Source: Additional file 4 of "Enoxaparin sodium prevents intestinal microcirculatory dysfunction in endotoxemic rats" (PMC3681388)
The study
The authors give anaesthetised male Wistar rats intravenous lipopolysaccharide (LPS, 15 mg/kg) to induce endotoxemia, with or without enoxaparin (a low-molecular-weight heparin), and examine the microcirculation of the exteriorised terminal ileum in mucosa, muscle and Peyer's patch. Sham-operated rats are the control.

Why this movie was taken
It is the example of intestinal muscle from the LPS group, without enoxaparin, filmed at 240 min after the start of the protocol. It is a single greyscale view from a sidestream dark-field video microscope. No dye is used: green light is absorbed by haemoglobin in red blood cells, so vessels containing red cells look dark on a paler background; superficial capillaries and venules can be seen. The study counts vessels under 20 µm as small vessels and grades their flow as absent, intermittent, sluggish or continuous. Sequences were stored as 10 s recordings; the playback speed of this file is not stated. No clock or scale bar is visible.

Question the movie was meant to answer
What is the state of blood flow in the small vessels of the intestinal muscle in an LPS-treated rat, and is it the same across the field?

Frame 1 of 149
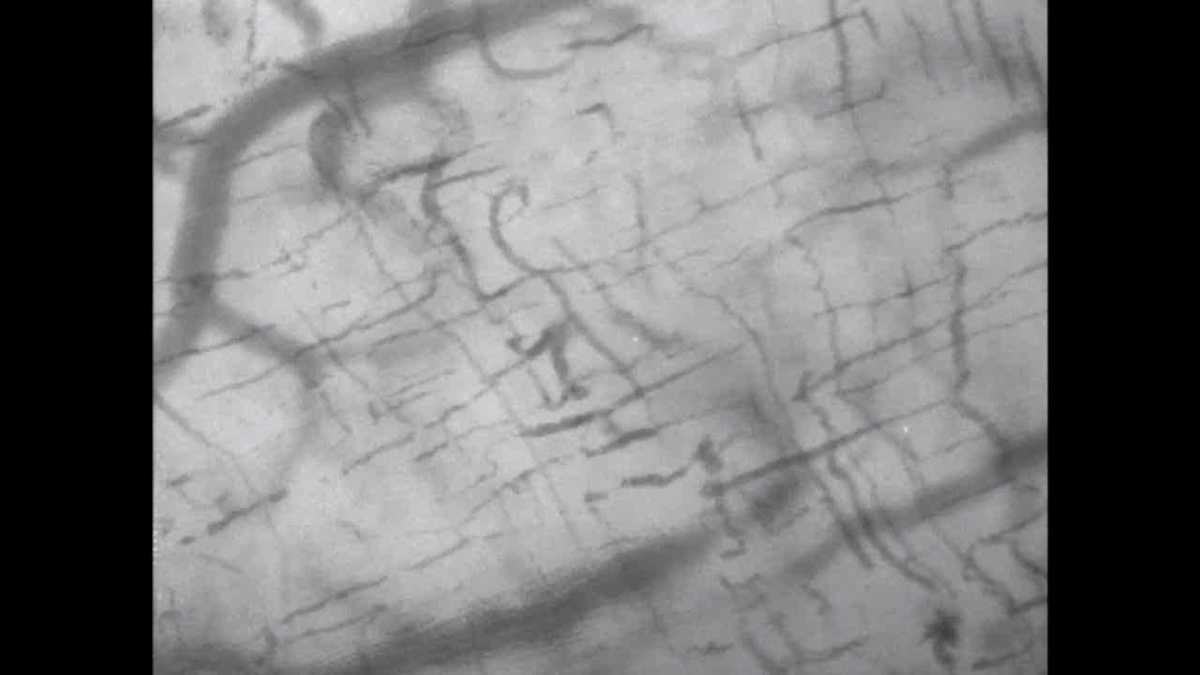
The muscle wall of the ileum is fed by a capillary mesh laid out along its smooth muscle fibres. The muscle has an outer longitudinal and an inner circular layer, so its capillaries form two sets of fine parallel lines crossing at nearly right angles, linked by short, tortuous connections. The broad, blurred trunks, one branching beside the capillary field, are probably larger vessels lying deeper, perhaps submucosal venules. Normally arterioles feed this mesh, red cells pass through in single file to deliver oxygen, and venules drain it.

LPS challenges this supply. In other endotoxemia work, it activates endothelium and leukocytes, promotes microthrombi, stiffens red cells and disturbs arteriolar control, so some capillaries stall while neighbours keep flowing.

At 240 min the mesh still holds red cells across much of the field, but its filling is uneven: some capillaries are long, continuous dark lines, while others break into short segments. Only haemoglobin gives contrast, so a break may be a plasma gap, a capillary empty of red cells, or one dipping out of focus. A filled capillary may equally be perfused or packed with stationary cells. This frame therefore shows where red cells are, not whether they move; the test is whether those columns and gaps shift.

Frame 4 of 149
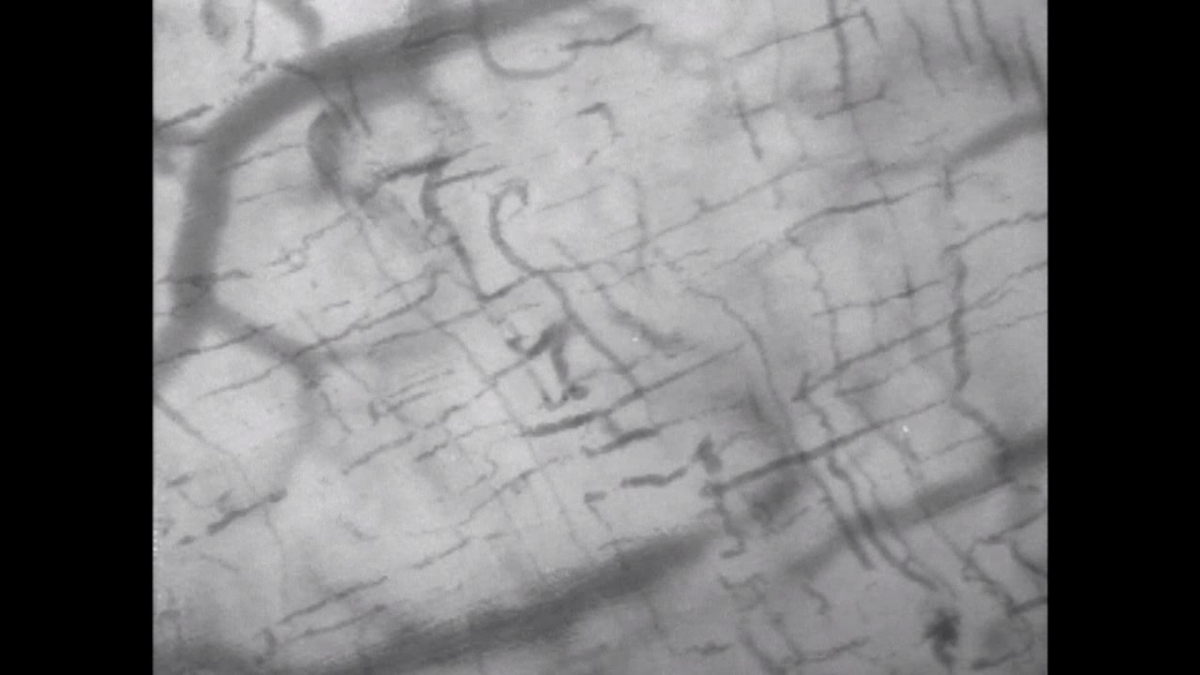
The capillary mesh has not visibly rearranged its red cells over these few frames. In the broken capillaries, including the short dark segments between the branching trunk and the tortuous vessels, the same columns and gaps stay in the same places. The smooth muscle also holds still, so contraction is not masking or mimicking flow.

If the file spans the 10 s recording, this interval is about 0.2 s. In healthy muscle, red cells commonly travel at hundreds of micrometres per second, so a moving plasma gap could already have shifted. The fixed pattern therefore leans toward sluggish or stopped flow in these segments, but intermittent flow caught in a pause, or a capillary leaving the focal plane, would look the same. The continuous dark capillaries and the larger trunks remain undecided, because closely packed red cells can stream past without changing the vessel's outline.

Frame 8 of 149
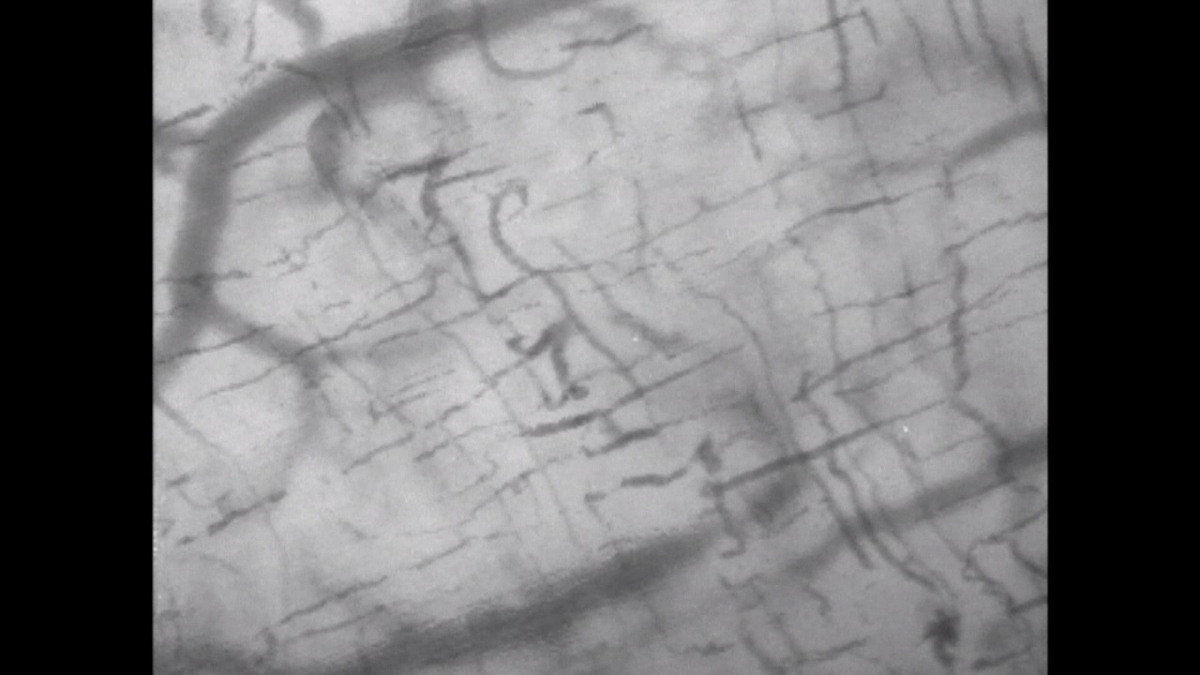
The red cells in the broken capillaries still have not visibly advanced. The short columns and gaps beside the branching trunk, and the dark segments around the tortuous vessels, keep their places through every frame of this interval. If the file spans the 10 s recording, the pattern has now held for almost half a second, so a brief gap between passing cells becomes a less likely explanation, and stopped or very slow flow a more likely one. A longer pause in intermittent flow, or vessels dipping out of focus, would still fit.

Some fainter capillaries vary slightly in contrast, but no gap travels along them, so this is not evidence of flow. The continuous capillaries and deeper trunks keep their outlines and show no cell group that can be followed. Whether they remain perfused beside stalled neighbours is therefore still open, and stillness alone cannot tell us whether microthrombi, stiff red cells or low driving pressure is responsible.

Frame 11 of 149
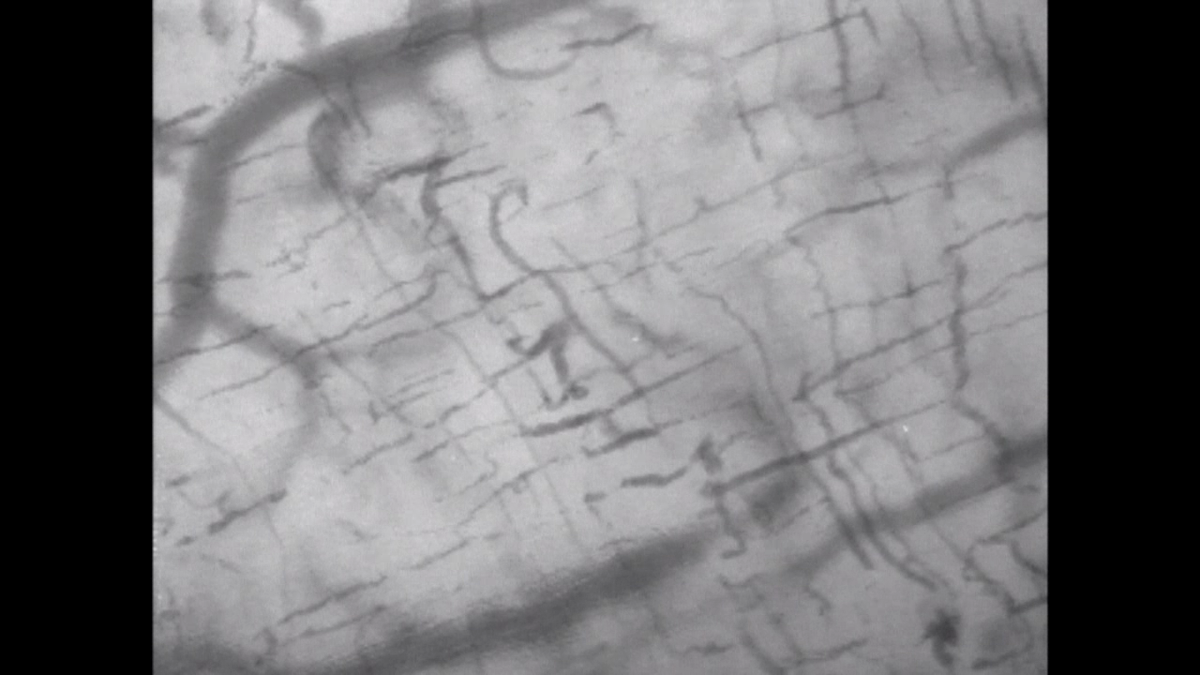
The broken capillaries in the muscle still do not visibly pass red cells along. The short columns and plasma-like gaps beside the branching trunk, and those running over the muscle below it, stay in place through each frame, and the tortuous vessels keep the same filling. Small differences in the contrast of faint capillaries come and go without a travelling gap.

If the file spans the 10 s recording, the pattern has now held for about 0.7 s. An anaesthetised rat's heart commonly beats five or six times a second, so several pulses have probably passed without visibly advancing these columns. That makes a brief lull between heartbeats an unlikely explanation. Slower arteriolar vasomotion, which can interrupt capillary flow for seconds, remains possible, so intermittent flow is not excluded. The continuous capillaries and deeper trunks still offer no trackable cell groups, so their perfusion remains undecided.

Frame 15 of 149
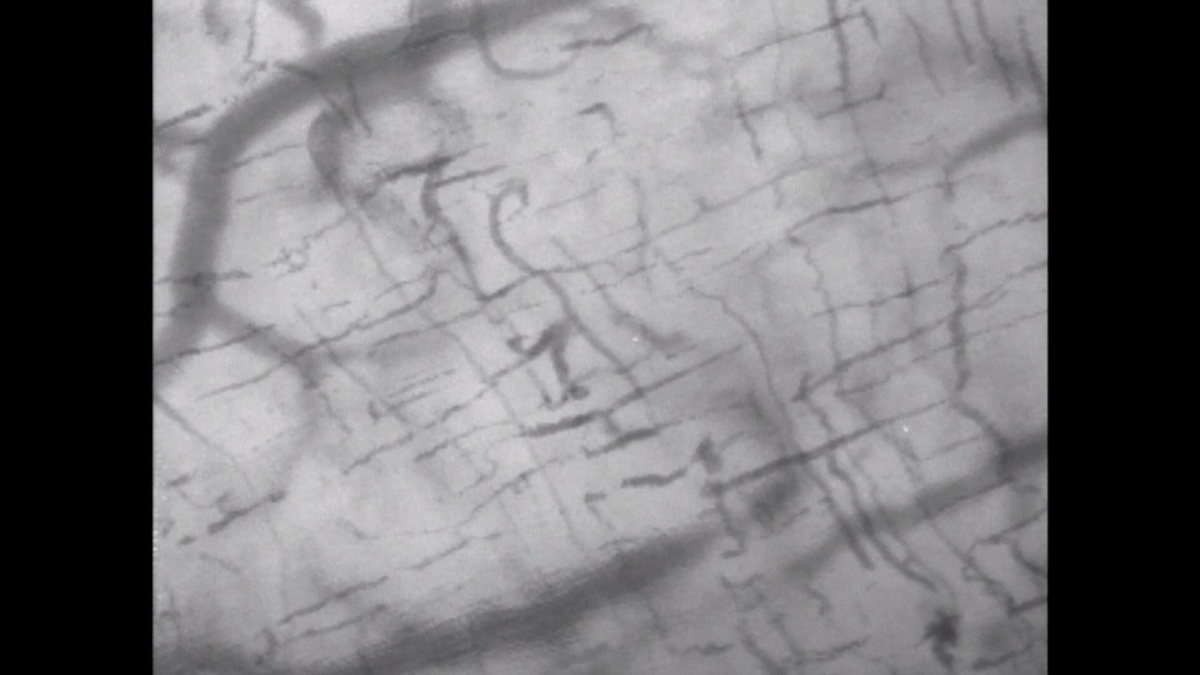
One thin muscle capillary now visibly passes red cells while its neighbours stay stalled. In the muscle below the tortuous vessels, it runs from a filled crossing capillary to the edge of the lower trunk, and its whole train of cells and pale gaps surges toward that trunk by about a twentieth of the capillary's visible length between frames 11 and 15. The capillary wall and the crossing vessels do not move, so the cells have advanced inside the lumen. If the file spans the 10 s recording, this took about 0.3 s after almost no progress in the first 0.7 s, so its flow is slow and jerky.

The short columns between the branching trunk and the tortuous vessels keep their ends and spacing, which favours stopped flow there, though a longer vasomotor pause remains possible. If these columns are truly stalled, their red cells would keep unloading oxygen without being replaced, so the adjacent smooth muscle would depend on diffusion from neighbours that still flow. This movie does not measure oxygen, so that consequence is inferred. The deeper trunks stay dark, showing that they contain blood but not whether it moves.

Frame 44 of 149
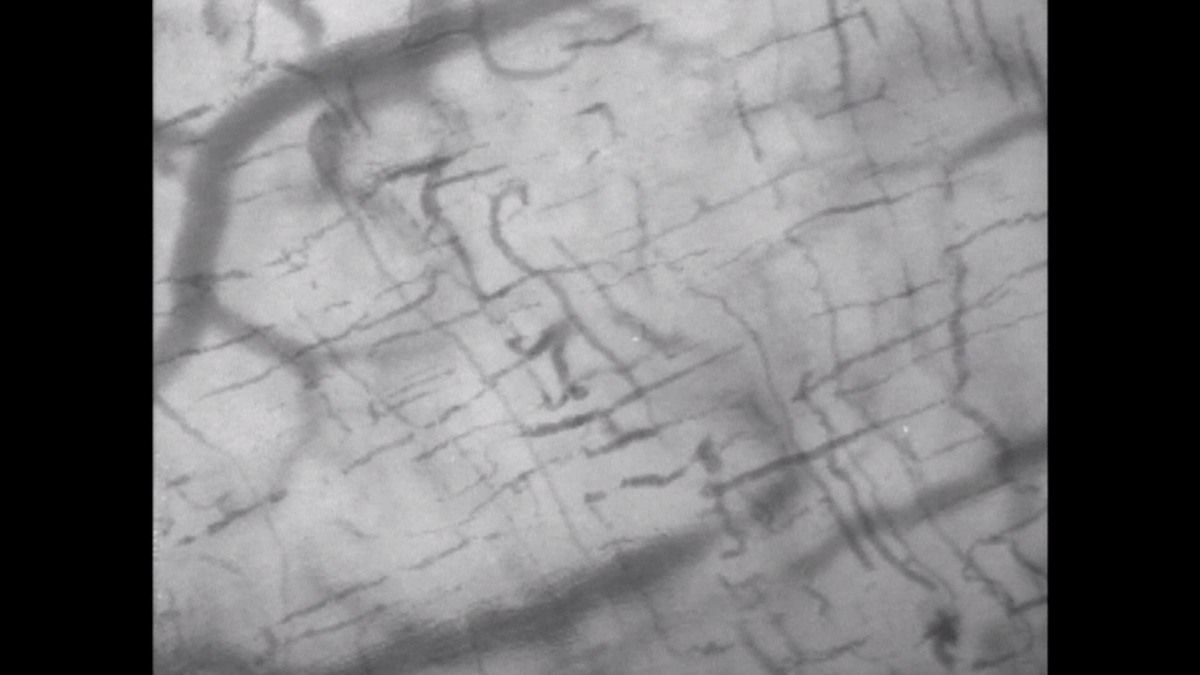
Flow in the muscle is clearly uneven: most broken columns stay stalled, while several capillaries of one fibre direction carry red cells at very different speeds. A long thin capillary between the lower trunk and the side loop flows fast. A pale plasma gap enters its lower end at frame 36, reaches its middle at 37 and its upper part at 38, so blood runs toward the side loop at roughly 40% of the visible length per frame. The vessel beneath the fork of the branching trunk also flows, passing pale gaps toward the trunk's lower limb between frames 17 and 22.

The capillary that surged earlier now creeps toward the lower trunk, but not steadily: its cells slip back between frames 18 and 23 before advancing again. In the pale muscle enclosed by the trunk's branch, a faint capillary carries sparse cells that move apart from one point, some toward the fork and some away, so a feeding vessel probably joins there.

Around the tortuous vessels the columns end where they did at frame 15, almost 3 s into the recording if it spans 10 s. A long vasomotor pause could still explain them, and their persistence cannot separate microthrombi from stiff red cells or low driving pressure.

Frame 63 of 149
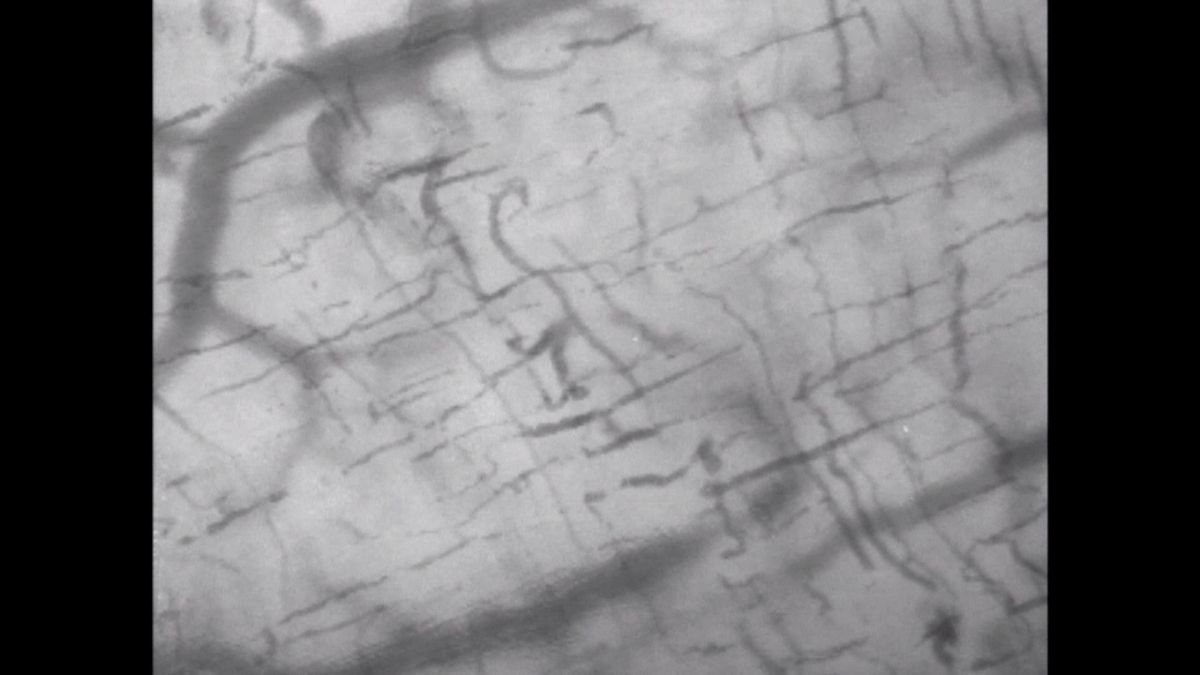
The flowing capillaries keep flowing beside stalled neighbours, and at least one of them is being pushed rhythmically. In the creeping capillary below the tortuous vessels, the red-cell train slips back between frames 48 and 53, then advances again past its earlier position, so it nets only a short step toward the lower trunk. The vessel beneath the trunk's fork passes a pale plasma gap at frames 47 to 52 and another at 61 to 67, about 15 frames later. If the file spans the 10 s recording, that is about once a second, much slower than a rat's heartbeat. Breathing or the ventilator, acting on arterial or venous pressure, is a likelier driver; this movie records neither.

The long thin capillary toward the side loop still flows fast in the same direction, and the sparse cells in the muscle enclosed by the branch keep moving apart. The main broken columns around the tortuous vessels and beside the trunk end where they did at frame 44. After just over 4 s they fit absent flow better than sluggish flow, although a long vasomotor pause is still possible. The blurred vessel below the side loop varies in grain without direction, so it shows no flow.

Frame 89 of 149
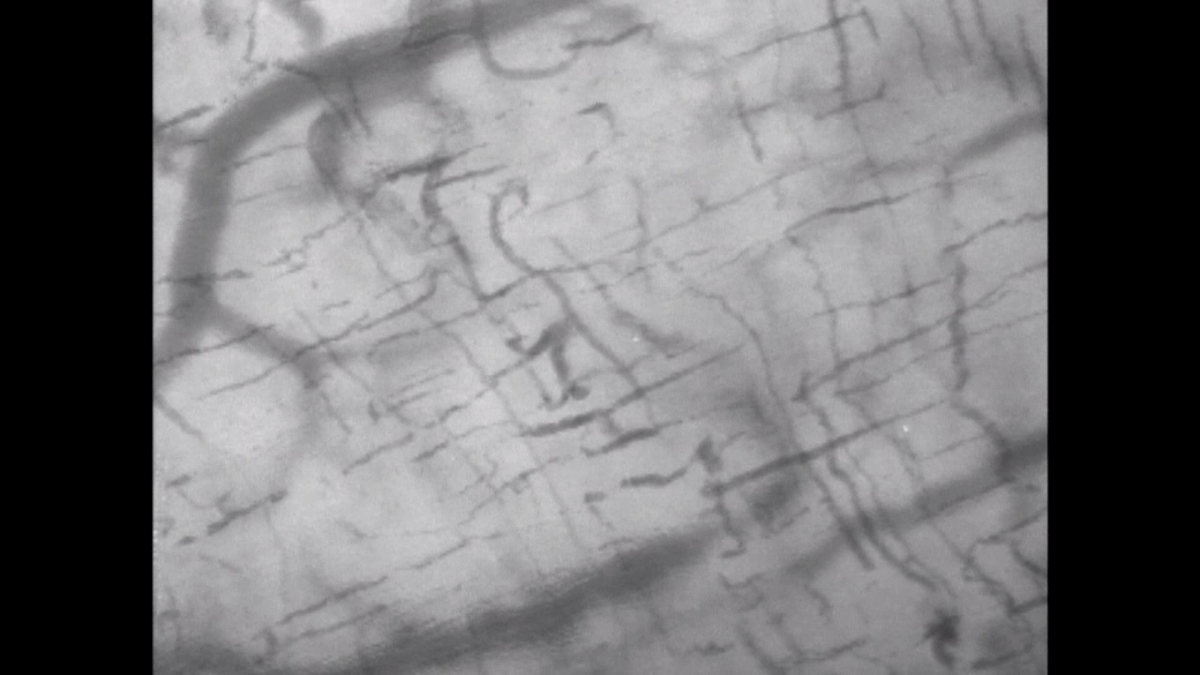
The muscle's stalled and flowing capillaries remain the same ones. Broken columns in both crossing sets, and in the tortuous links, have kept their ends and spacing since frame 63, almost 6 s into the recording if it spans 10 s. That strengthens the case for absent flow in these segments, although a longer intermittent pause is not excluded.

The vessels that clearly flow run along only one of the two fibre directions. The creeping train below the tortuous vessels slips back between frames 65 and 70, then gains ground toward the lower trunk. The vessel beneath the fork passes further plasma gaps at frames 75 to 82 and from 87. Its gaps, the creeping cells' forward steps and a tiny sideways shift of the branching trunk recur at about 15 frames. A shared mechanical rhythm fits this; anaesthetised rats are commonly ventilated at about that rate, for example 56 breaths per minute (PMC5269405).

Stalled columns in both sets mean the fault is probably not confined to one layer. Low inflow from shared arterioles would slow many vessels together, so fast vessels beside stopped ones fit scattered plugging or locally closed feeders rather better. Pressure from the microscope tip could also stop some capillaries.

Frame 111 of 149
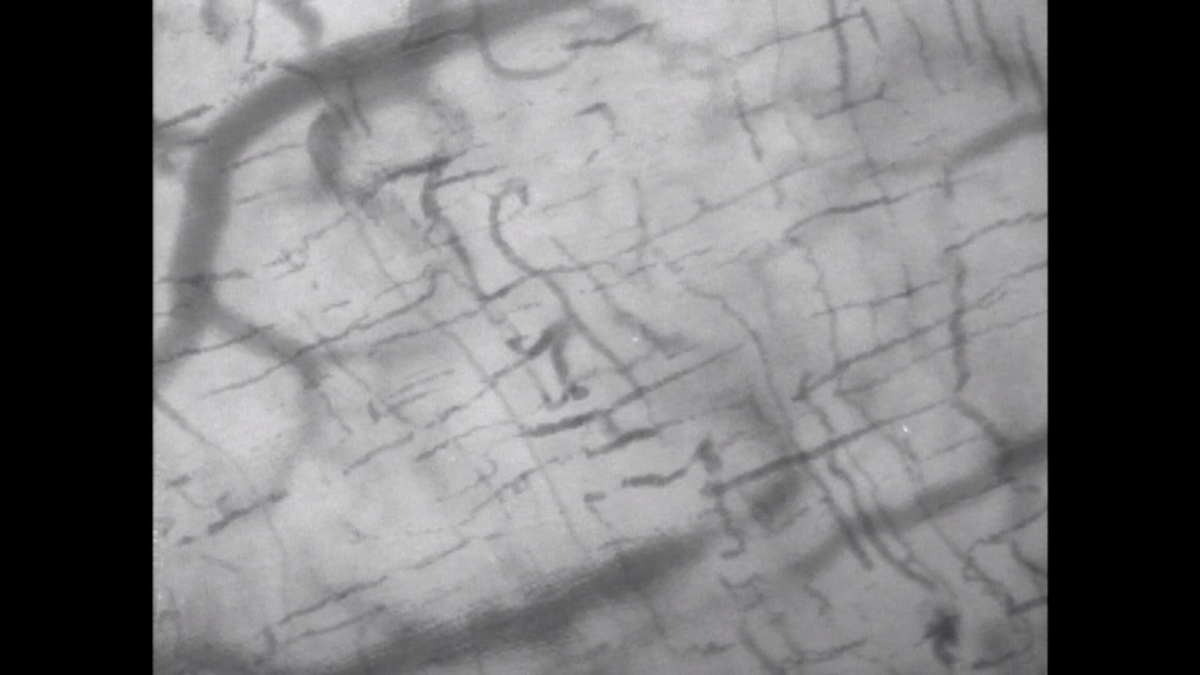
The clearest broken capillaries still hold their red cells in place, while the few flowing ones continue. Around the tortuous vessels and in the muscle beside the branching trunk, the main columns keep their ends and spacing. If the file spans the 10 s recording, they have now been fixed for over 7 s, which strengthens the case for absent flow, although slow vasomotion could still restart it.

The vessel beneath the trunk's fork shows a long plasma gap, which leaves it pale as it passes toward the trunk's lower limb by about frame 97 before red cells darken it again. The creeping capillary below the tortuous vessels slips back slightly by frame 100, then steps toward the lower trunk, carrying a long pale stretch down its length; this change in its continuity is moving plasma and cells, not a change of focus. Small contrast changes in capillaries without a travelling gap may still be focus.

Stalled red cells would probably be losing oxygen, but this green light is absorbed almost equally by oxygenated and deoxygenated haemoglobin, so their unchanged darkness cannot show it. The larger trunks keep their calibre, with flow still undecided.

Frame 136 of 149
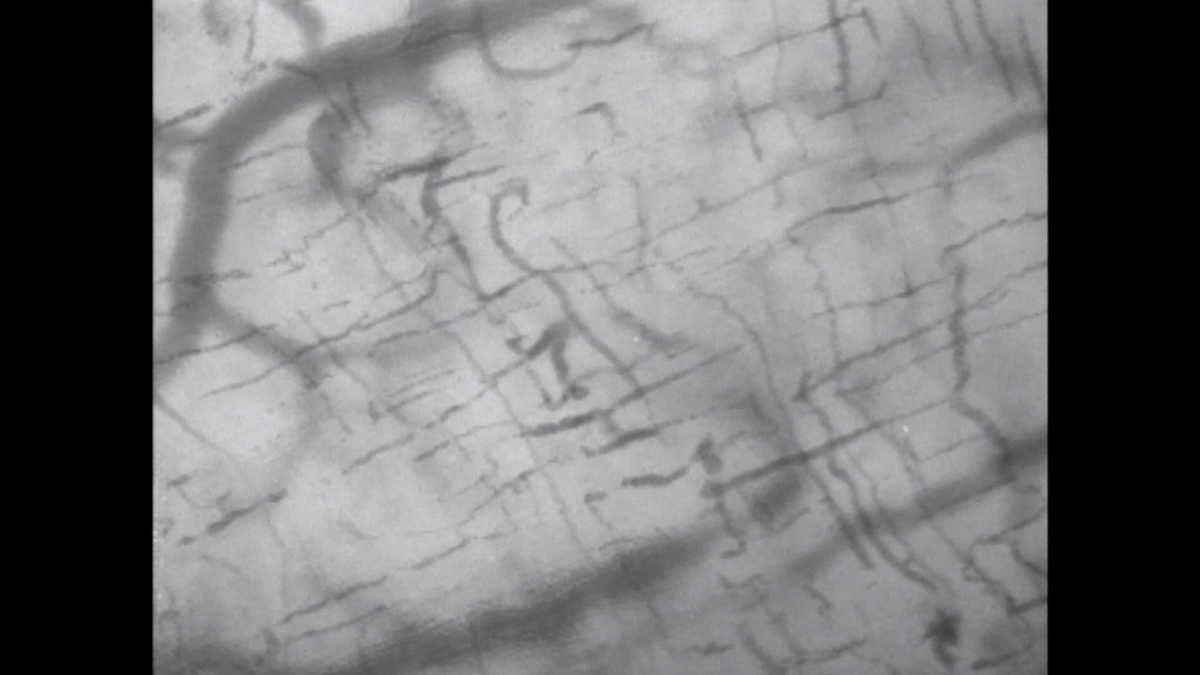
The muscle wall has mixed perfusion: many capillaries stay stalled while a few beside them carry blood at very different speeds. The broken columns around the tortuous vessels and next to the branching trunk keep their ends and spacing. If the file spans the 10 s recording, they have now been fixed for about 9 s, favouring absent flow over sluggish flow, though a longer vasomotor pause would fit.

The creeping capillary below the tortuous vessels makes one of its larger net advances toward the lower trunk, in steps separated by small pull-backs. The vessel beneath the trunk's fork passes another plasma gap at frames 119 to 126, and the long capillary beside the creeping one still streams the opposite way, toward the side loop. Neighbouring parallel capillaries therefore feel opposite pressure gradients and very different resistance, which a single drop in arterial pressure would not readily produce.

The blurred vessel running from the side loop toward the tortuous capillaries changes in grain, but no more than the tissue beside it and without a travelling pattern, so its flow remains undecided. So does that of the larger trunks, and the cause of the stalling is unresolved.

